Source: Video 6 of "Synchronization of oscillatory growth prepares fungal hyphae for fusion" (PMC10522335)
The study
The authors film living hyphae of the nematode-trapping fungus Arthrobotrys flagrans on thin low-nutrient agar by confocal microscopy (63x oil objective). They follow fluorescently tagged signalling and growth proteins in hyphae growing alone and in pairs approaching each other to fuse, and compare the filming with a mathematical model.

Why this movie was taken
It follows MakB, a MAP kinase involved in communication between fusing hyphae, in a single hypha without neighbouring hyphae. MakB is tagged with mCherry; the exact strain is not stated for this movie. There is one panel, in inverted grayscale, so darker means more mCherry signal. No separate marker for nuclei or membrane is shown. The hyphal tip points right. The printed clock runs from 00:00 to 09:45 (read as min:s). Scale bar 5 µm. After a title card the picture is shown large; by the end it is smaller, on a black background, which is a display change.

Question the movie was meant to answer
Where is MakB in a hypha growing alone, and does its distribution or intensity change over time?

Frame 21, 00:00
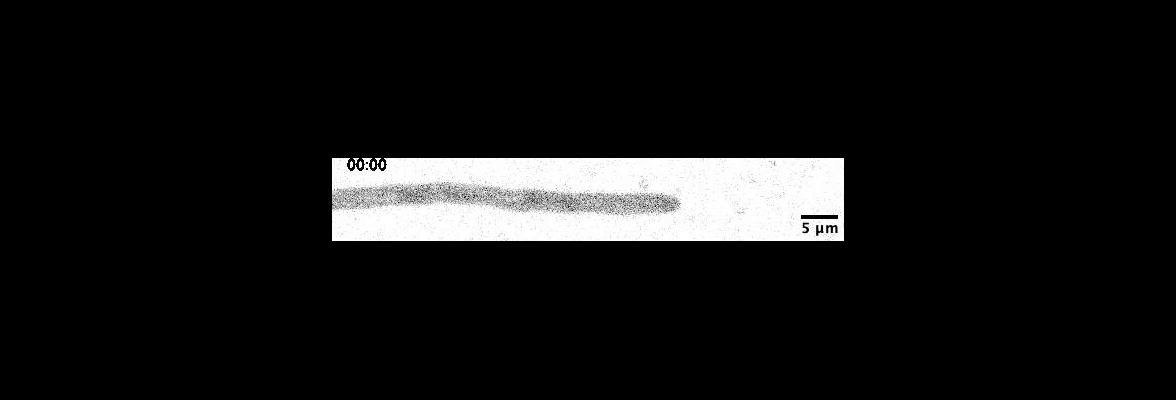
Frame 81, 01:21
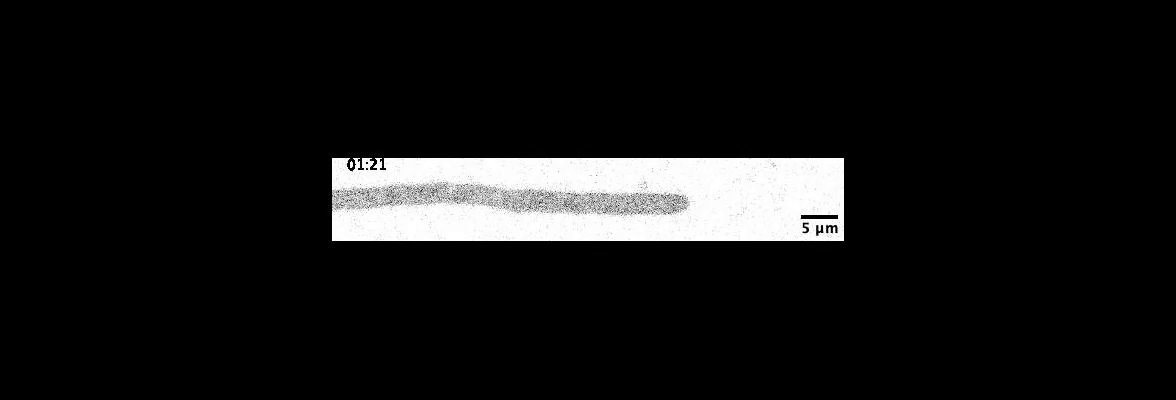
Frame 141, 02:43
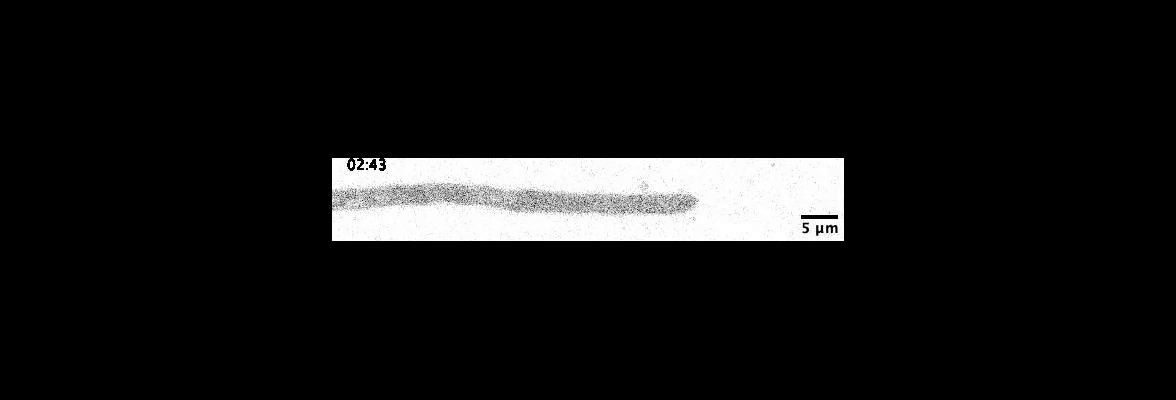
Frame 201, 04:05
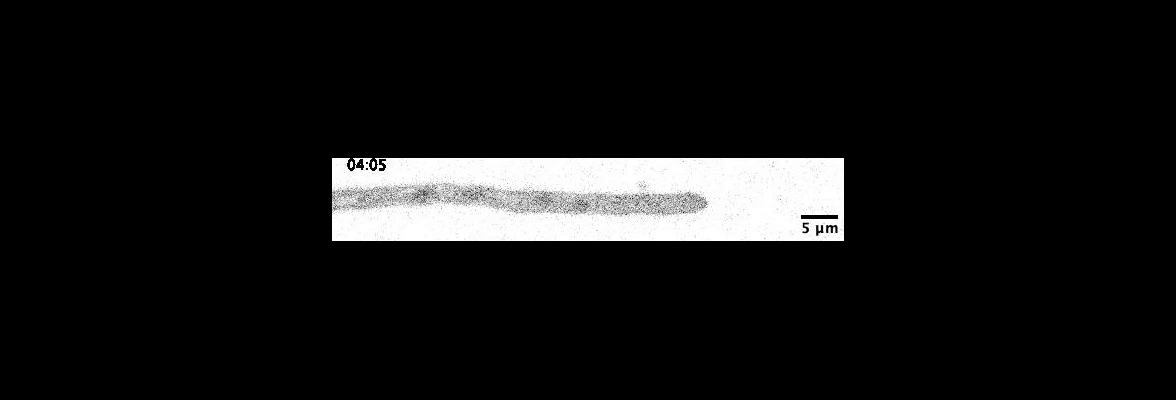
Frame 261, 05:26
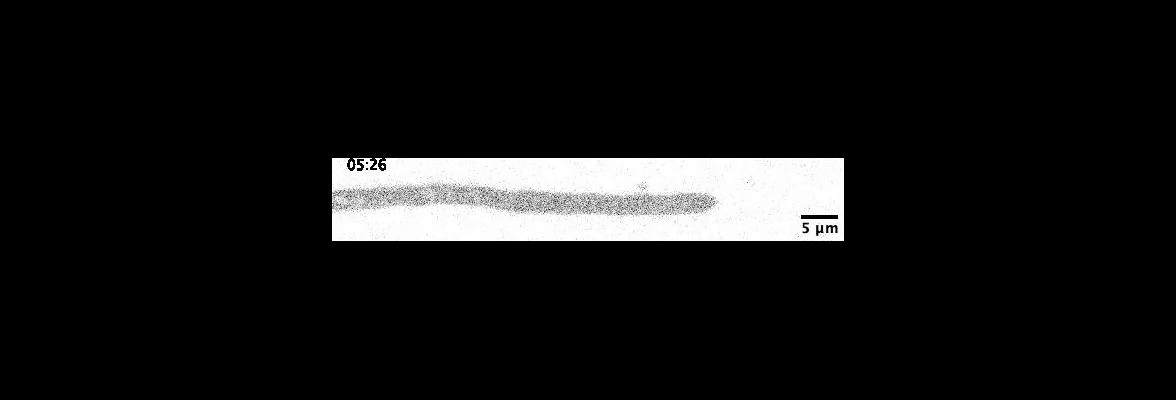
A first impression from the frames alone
MakB shuttles between cytoplasm and probable nuclei with a regular 2.3 to 2.4 min rhythm, without any partner. Seen: MakB-mCherry gathers and disperses four times, centred near 02:04, 04:22, 06:47 and 09:06. The faint patches that fade in the first 40 s fit the tail of an earlier round. Recovery of the patches rules out bleaching as the cause of their loss, and total signal hardly varies with the cycle, so the kinase is mostly relocated. Known: the related kinase MAK-2 is described as pulsing at tips of fusing Neurospora cells. A regular rhythm in a lone hypha, located mainly in compartments behind the tip, is not explained by turn-taking with a partner. Inference: a cell-autonomous feedback oscillator controls nuclear import, export or retention of MakB.

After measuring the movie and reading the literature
Fungal kinase pulses in nuclei without a partner
In a lone fungal hypha a signalling kinase gathers in four probable nuclei at once and leaves again about every 2.4 minutes, which the source paper already reports and plots from this same movie.

The observation is real, in one hypha. MakB-mCherry collects in four patches, fades to background and collects again. In the straightened hypha, 4 of 4 patches peak in 4 of 4 rounds, within 0-20 s of each other. Mean contrast peaks at 122, 265, 408 and 544 s, a period of 142 s, and falls to about 1.0 between; patch-free sites stay flat. Bleaching cannot restore patches and repeated frames are uniform. Edge sharpness does not follow the cycle, though I did not prove that it would catch a focus change.

No movie carries a nuclear marker or inert fluorophore, so 'nuclei' is inferred. The inference is strong. Video 7 also carries SofT-GFP, and MakB pulses there sit on four moving tracks with less GFP than their flanks (0.65-0.73), which remain when MakB has left. Against this, the two ratios change together on those tracks (r 0.58-0.61), so some shared component is possible. Video 7 is probably the same hypha filmed next. Video 8, an independent specimen, gives only a weak lone-phase rhythm, about 150 s with autocorrelation 0.26, in one of two hyphae. My own measurements therefore hold no clear independent repeat; the paper reports eight lone hyphae.

The first reader's mechanism goes beyond the movie. A rhythm with no partner in view is supported. A feedback oscillator acting on nuclear import, export or retention is untested. The paper shows calcium pulses in paired hyphae, and with calcium chelated it saw no obvious ChsB oscillation and no SofT at tips, so MakB may read out a hypha-wide rhythm. In Video 7 SofT edge/cytoplasm rises with nuclear MakB (r 0.92), as the paper reports, but raw tip SofT does not (r -0.40).

The main finding is not new. The source states oscillatory recruitment of MakB to nuclei without neighbours, 130+/-33 s, n=45 in 8 hyphae, citing this movie. Figure 3-figure supplement 1 plots the trace and the histogram. The first reader, working without the paper, rediscovered it. A later Neurospora study finds a partner-free tip rhythm for another protein, EOP-1.

Two residues are not in the passages I read: several patches pulse together, and the tip is slowest near the nuclear peak (0.69 versus 1.01 um/min in Video 6). The second rests on tip shifts of about one pixel, probably in one hypha, with surrogate p of 0.06-0.11 in Video 6 and no surrogate for Video 7. It is a lead, not a result.

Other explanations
1. Focus drift or stage movement: sharpness r -0.18, and GFP dips stay while MakB cycles; about 3%. 2. Bleaching, display scaling or repeated frames: patches recover, patch-free sites stay flat, repeats are uniform; about 1%. 3. Local cytoplasm volume or vacuole movement: mean MakB and GFP contrasts are opposite on the same tracks, but their changes correlate positively at 0.58-0.61; about 4%. 4. MakB as readout of a hypha-wide calcium and secretion rhythm instead of its own loop: not excluded, about 50%. The paper reports R-GECO pulses (104 s, in paired hyphae), and with EGTA no obvious ChsB oscillation and no SofT at tips; MakB in EGTA was not seen. 5. Hidden partner out of view: about 5%.

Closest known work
Nearest: PMC10522335 (source, opened): same movie, same finding, similar period, same partner-free reading; one region measured per hypha in the figures seen. PMC13075794 (opened by keyword): Neurospora EOP-1 oscillates at tips of isolated germlings, called cell-autonomous, and cites the A. flagrans result; different protein, at the membrane. PMC4239118 (opened by keyword): dynamic nuclear accumulation of MAK-2 in communicating hyphae (Fig. S4 legend); partner present. PMC4238974 (abstract only): MAK-2 module at tips about every 8 min in paired germlings. PMC2219999 (abstract only): yeast Fus3 nuclear accumulation depends on phosphorylation and on Dig1/Dig2. Haj Hammadeh 2022, cited by the source, was not found in the search and not read. Left as new: only the two small residues under novel_case.

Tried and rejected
Tip MakB pulses in Video 6: noisy, correlation 0.53 (tip) and 0.40 (tip/cytoplasm), not claimed. SofT against MakB in Video 7: SofT edge/cytoplasm and tip/cytoplasm rise with MakB (r 0.92, 0.89), but raw tip SofT goes the other way (r -0.40) and cytoplasmic SofT falls (r -0.89), so the in-phase result depends on dividing by the cytoplasm. T1 against T2 in Video 8 by whole-hypha patchiness: r -0.16 to 0.27, uninformative, since hyphae leave the fixed centreline and pale vacuole-like areas dominate T2; it does not test the paper's claim. RimA (Video 12) as negative control: no 140 s peak in patchiness, but 20 s sampling, slow trends and a different protein make it weak. First Video 7 script ran out of memory, redone. Registration of Videos 6 and 7 gave no decisive score; the match rests on the same bend, debris speck and tip position.

